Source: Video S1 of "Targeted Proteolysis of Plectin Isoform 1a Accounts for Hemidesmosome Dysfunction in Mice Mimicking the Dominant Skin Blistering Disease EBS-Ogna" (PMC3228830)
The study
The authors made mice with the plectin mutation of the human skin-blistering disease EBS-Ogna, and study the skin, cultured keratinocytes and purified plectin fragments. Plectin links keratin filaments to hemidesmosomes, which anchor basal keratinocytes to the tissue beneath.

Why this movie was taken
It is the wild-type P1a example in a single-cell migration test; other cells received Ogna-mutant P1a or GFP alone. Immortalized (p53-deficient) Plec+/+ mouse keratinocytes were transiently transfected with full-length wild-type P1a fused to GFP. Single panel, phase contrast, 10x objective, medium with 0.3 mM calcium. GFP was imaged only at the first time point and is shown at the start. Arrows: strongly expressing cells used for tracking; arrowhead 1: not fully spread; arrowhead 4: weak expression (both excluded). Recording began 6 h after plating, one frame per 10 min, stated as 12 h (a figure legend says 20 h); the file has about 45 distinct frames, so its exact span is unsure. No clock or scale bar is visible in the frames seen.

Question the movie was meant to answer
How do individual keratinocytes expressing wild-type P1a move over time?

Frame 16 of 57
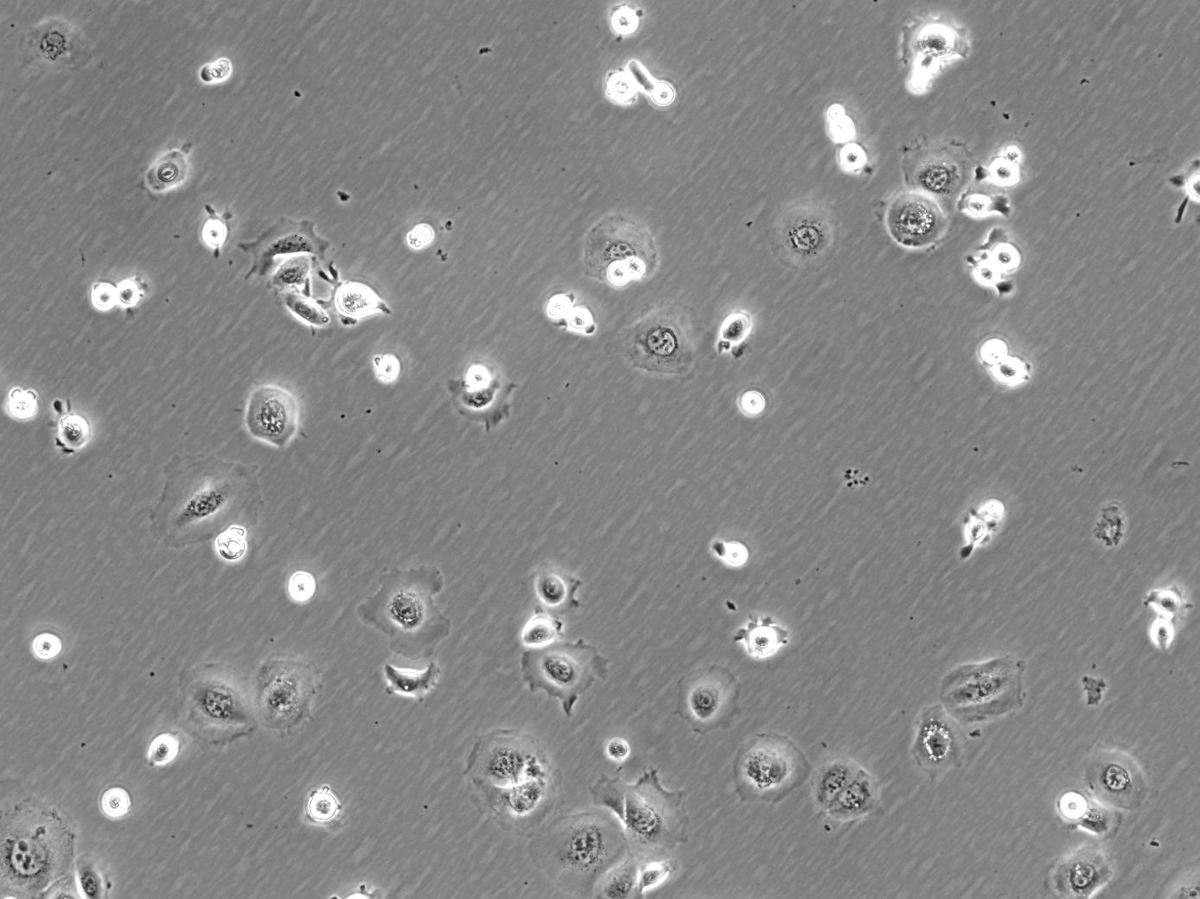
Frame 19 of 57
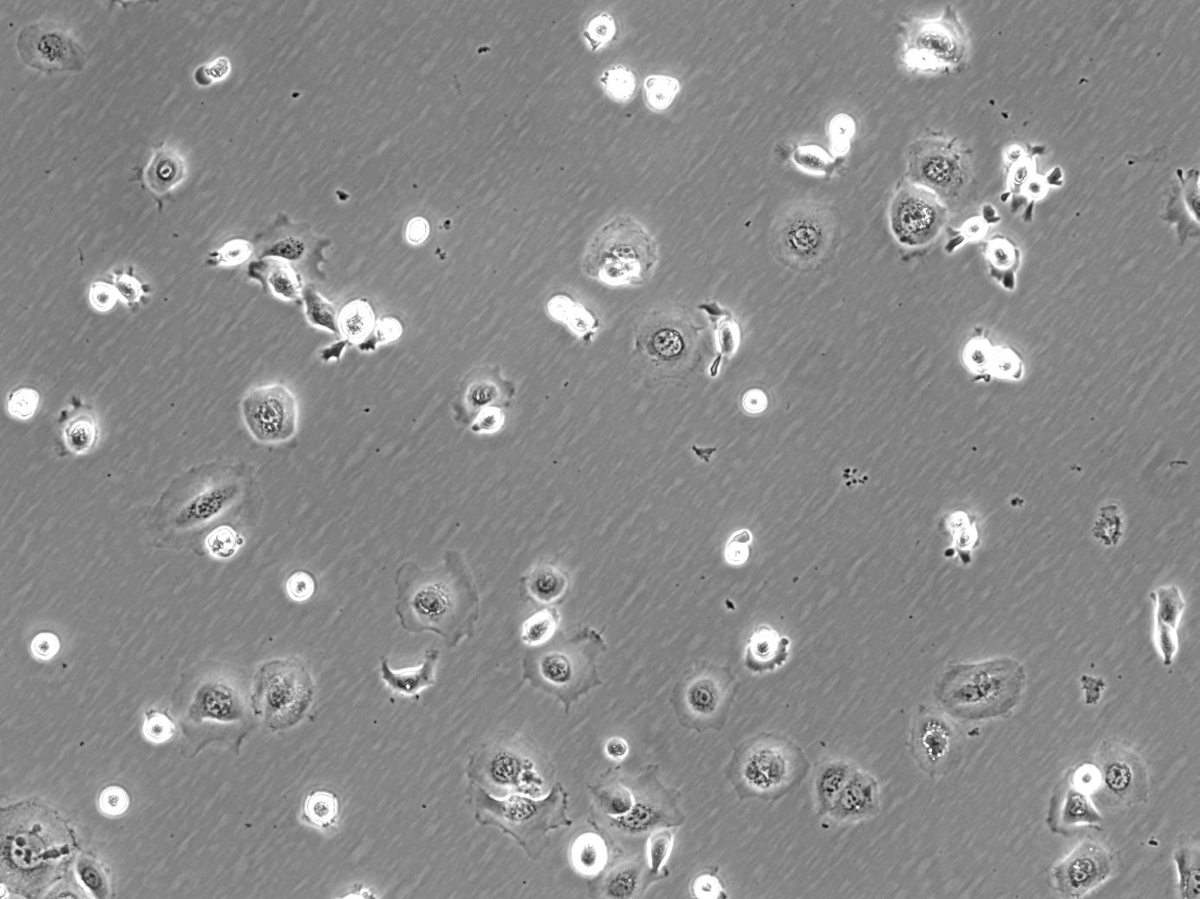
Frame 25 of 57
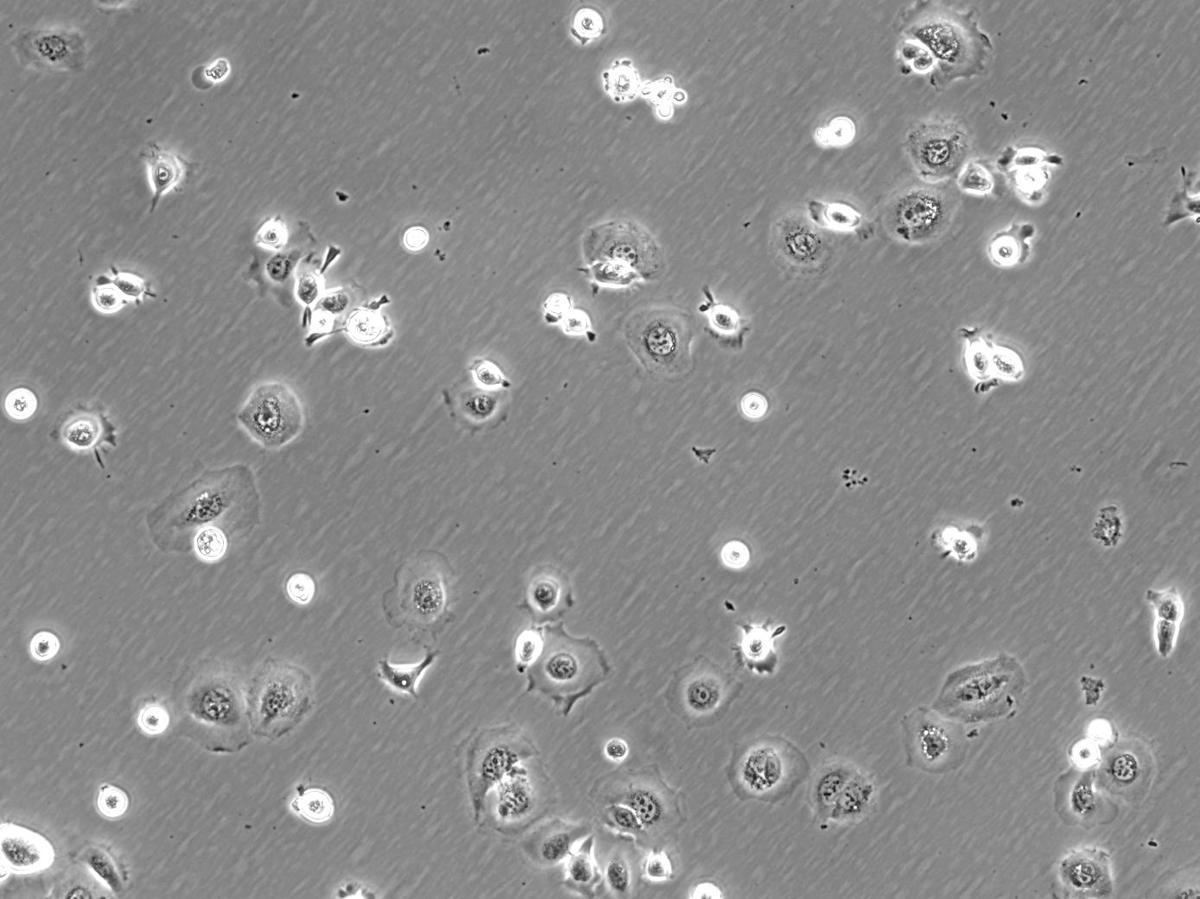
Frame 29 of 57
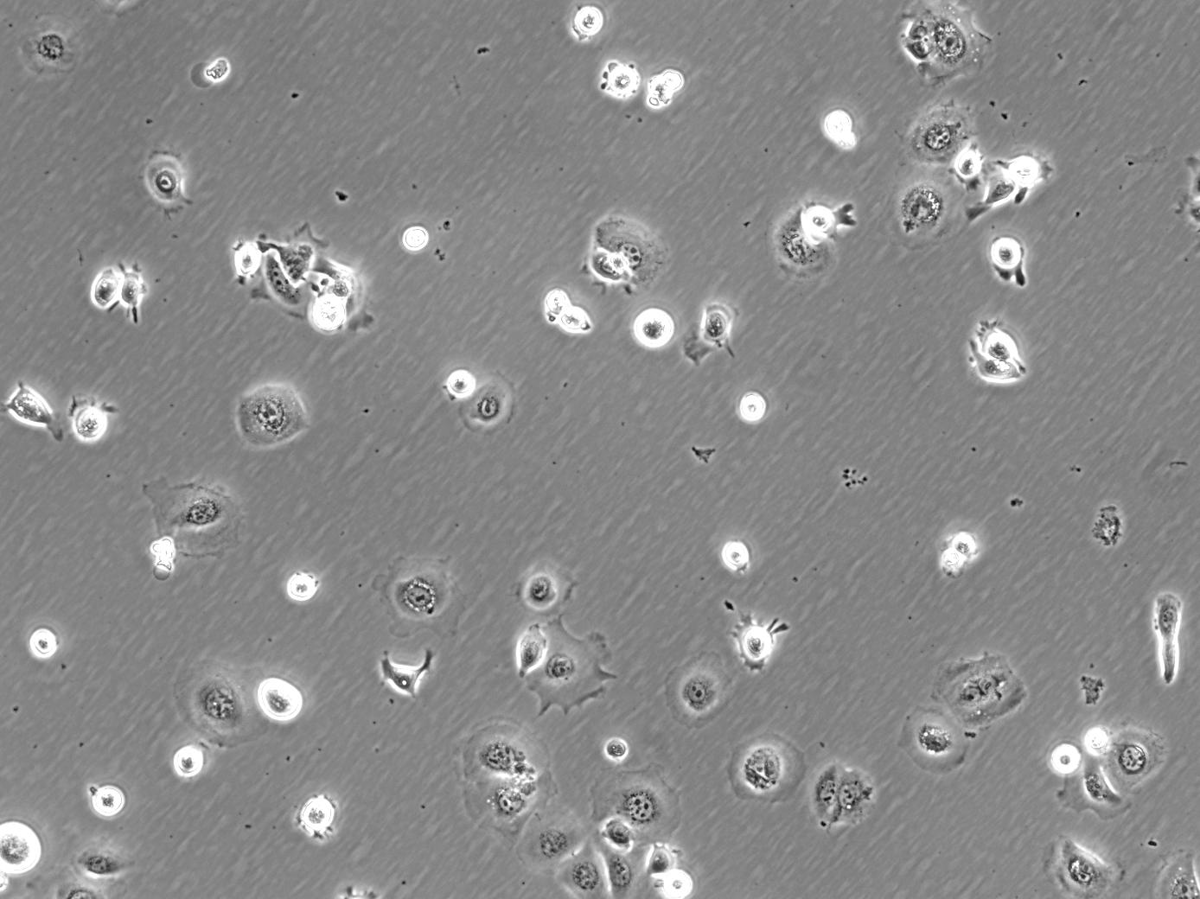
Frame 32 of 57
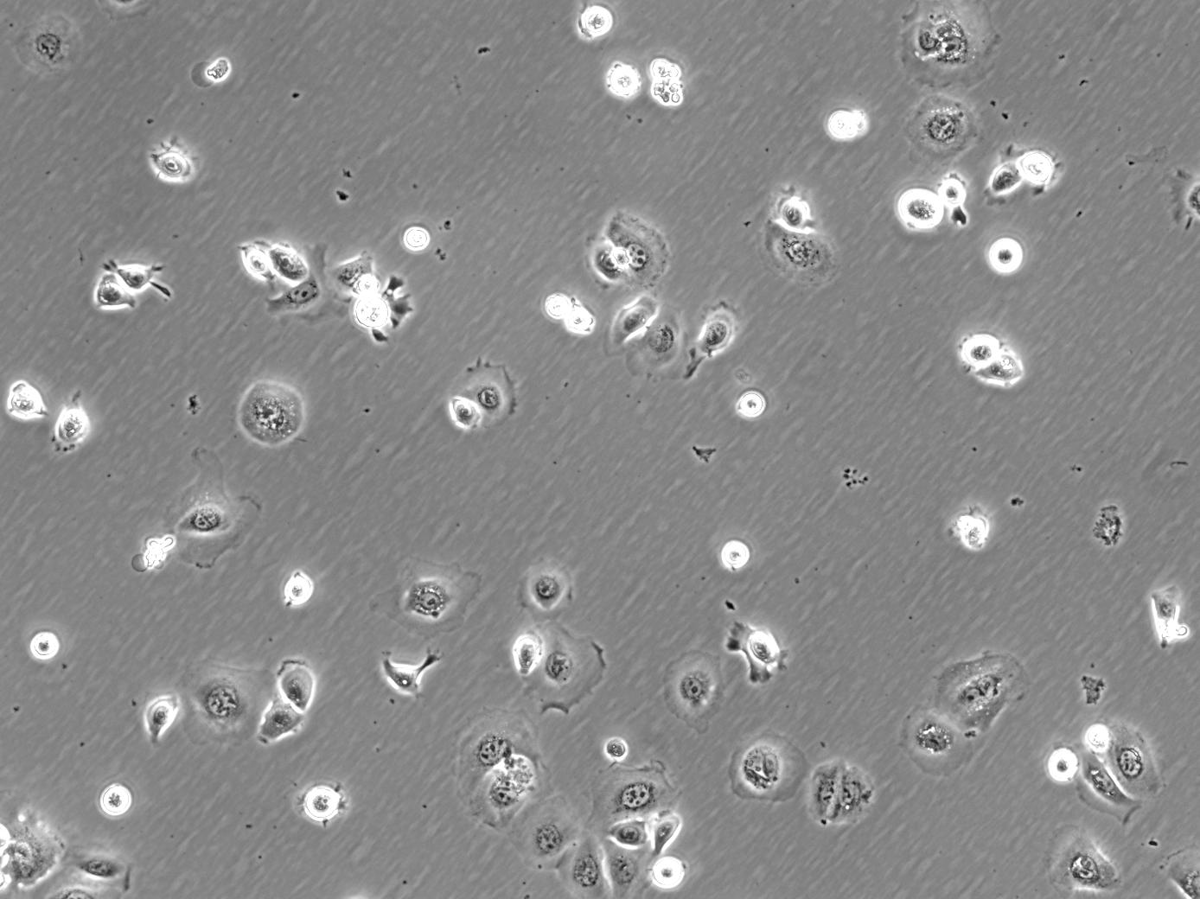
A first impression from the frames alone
A compact cell orbits a flat host in long same-direction runs that reverse. Seen: the notes record separate shifts of this cell, but in sequence they form runs. It goes clockwise from upper left (14) over the top (16), lower right (18), below (20), left (23) and back to the top (25), roughly one turn or more. It then goes counterclockwise: upper left (29), left (30), below (33), right (36), top (38), left (41), again more than one turn in about 160 min at the stated interval. It reverses again, returning over the top (46) to the right (48), wobbles near the top (49-51), and ends at the lower right. The host nucleus stays almost in place and its lamella often lies on the side opposite the satellite. Random probing should rarely give two successive runs of a full turn. Known: keratinocyte pairs confined on small islands can rotate persistently; here nothing visible confines the pair. Inference: the host margin, or a ring of matrix such as laminin-332 it deposited, may act as a circular track, or host lamella and satellite may chase or repel each other. Reversal in both senses argues against fixed cell chirality. Caution: one pair, and the 16-18 step may cross over the host rather than follow its rim.

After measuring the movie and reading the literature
Small skin cell circles its neighbour, then reverses
On open plastic, one compact mouse skin cell stuck to a flat neighbour went about one and a half turns around it one way and almost as far back, which looks like a variant of the pair rotation already described for touching skin cells and needs no more than ordinary short-term persistence of direction.

Sparsely plated keratinocytes touch, stay together and sometimes circle. The first reader thought one compact cell in the wild-type P1a movie orbits a flat neighbour in long runs that reverse, more than chance would give.

The motion is real, but it is one pair of about 17 followed by eye. Over all 45 phase frames, the compact cell goes 564 degrees clockwise in frames 13-27 and 517 degrees back in frames 27-42, with small back-steps, then makes shorter runs. Manual angles match an automatic satellite centroid to a median of 2 degrees; no step exceeds 97 degrees, jitter is below a pixel, and no phase frame repeats.

The decisive test goes against anything exotic. Steps are correlated (0.52, p=0.0001 against shuffling), so this is not independent probing. But a persistent random walk with the same step size and correlation gives as large a pair of opposite runs in about 5% of simulations, and in 25% if the first five steps are dropped. Ordinary persistence while attached is enough; a special reversing state is not needed.

The mechanism is mostly untested. The host is not a still centre: its nucleus shifts about 4 pixels away from the satellite in 43 of 45 frames, in phase, as expected of a coupled pair, though indentation may contribute. Satellite protrusions match recent motion; their power to predict the next step is not significant once step correlation is allowed for. A laminin ring or mutual repulsion cannot be tested without labels. Turning in both senses does argue against fixed chirality.

Rotation also occurs in Video S2 (Ogna): one sister pair turns about 800 degrees clockwise without a backward step, another 141 degrees counterclockwise, and a blebbed body makes one turn and stops. Eleven of about 17 pairs do not orbit, two of them measured at 46 and 8 degrees. None besides the focal pair makes long runs in both senses. The focal pair has no visible GFP, so nothing ties this to plectin.

The searched passages of the source paper and Figure 5 give only speed and scratch filling. The nearest paper opened, on zebrafish cell pairs, describes both handednesses, wobbling and the known in vitro ingredients; unconfined colonies also rotate. An unopened 2015 paper is titled as showing that rotation is the primary motion of paired human keratinocytes, and may include reversals.

What is left is a single unconfined, size-mismatched mouse pair turning fully both ways: a clear example of a known behaviour, of modest interest.

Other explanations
1) Satellite follows a host-made laminin-332 ring or the host rim, about 10%. For: nearly constant contact, centre distance 19-41 px. Against: host moves in counter-phase, overlap at frame 18. No matrix stain, so untested.
2) Host lamella and satellite chase or repel each other, about 10%. For: lamella often lies opposite. Against: geometry nearly forces that; host displacement peaks at zero lag. Not resolvable at 10 min.
3) Independent random probing, about 3%. Against: step correlation p=0.0001.
4) Artefact (drift, repeats, aliasing, identity swap), about 2%. Against: checks.
5) P1a effect: no support. The focal pair has no visible GFP and rotation occurs in both movies; one movie per construct cannot compare them.
6) Fixed cell chirality: contradicted by both senses in one pair and opposite senses in two sister pairs.

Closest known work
Nearest opened: PMC10259515 (passages read). Same: cell pairs rotate, both handednesses occur, wobbling is described, and in vitro pair rotation (Brangwynne 2000, Huang 2005) is summarised. Differs: zebrafish hair cells in vivo, up to 180 deg; the in vitro pairs it cites are said to need confinement.
PMC9943890 (opened): unconfined T84 clusters rotate, both senses equally likely between clusters, but direction persists within each. Differs: many cells, no reversal.
Nearest by title, not opened: Tate 2015, J Dermatol Sci, 'Rotation is the primary motion of paired human epidermal keratinocytes', found as reference 35 of PMC6904747 (opened); a search found no PMC copy. It may already contain reversals.
PMC4686989 (abstract only): model of coherent rotation under confinement. PMC3628097, PMC8128884 (opened): keratinocyte colony motion, no pair rotation in the passages found.
Left as new: one unconfined, size-mismatched mouse keratinocyte pair with more than a turn in each sense.

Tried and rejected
Checks followed a different pair (x 650, y 350) whose satellite swings on one side; checks were centred too low. Duplicate frames, drift, aliasing and identity swap were tested and rejected. Field-wide bright-blob tracking ran against general persistence: mean turning cosine was negative in 14 of 16 movers in Video S1 and 5 of 9 in Video S2; halo merging and shape change contaminate it, so free-cell persistence remains unmeasured. Protrusions predicting the next step or reversals: not shown. A special reversing state: not required. Laminin track and adhesion cannot be tested from phase contrast. Pair counts were by eye, with crowded clusters left out.

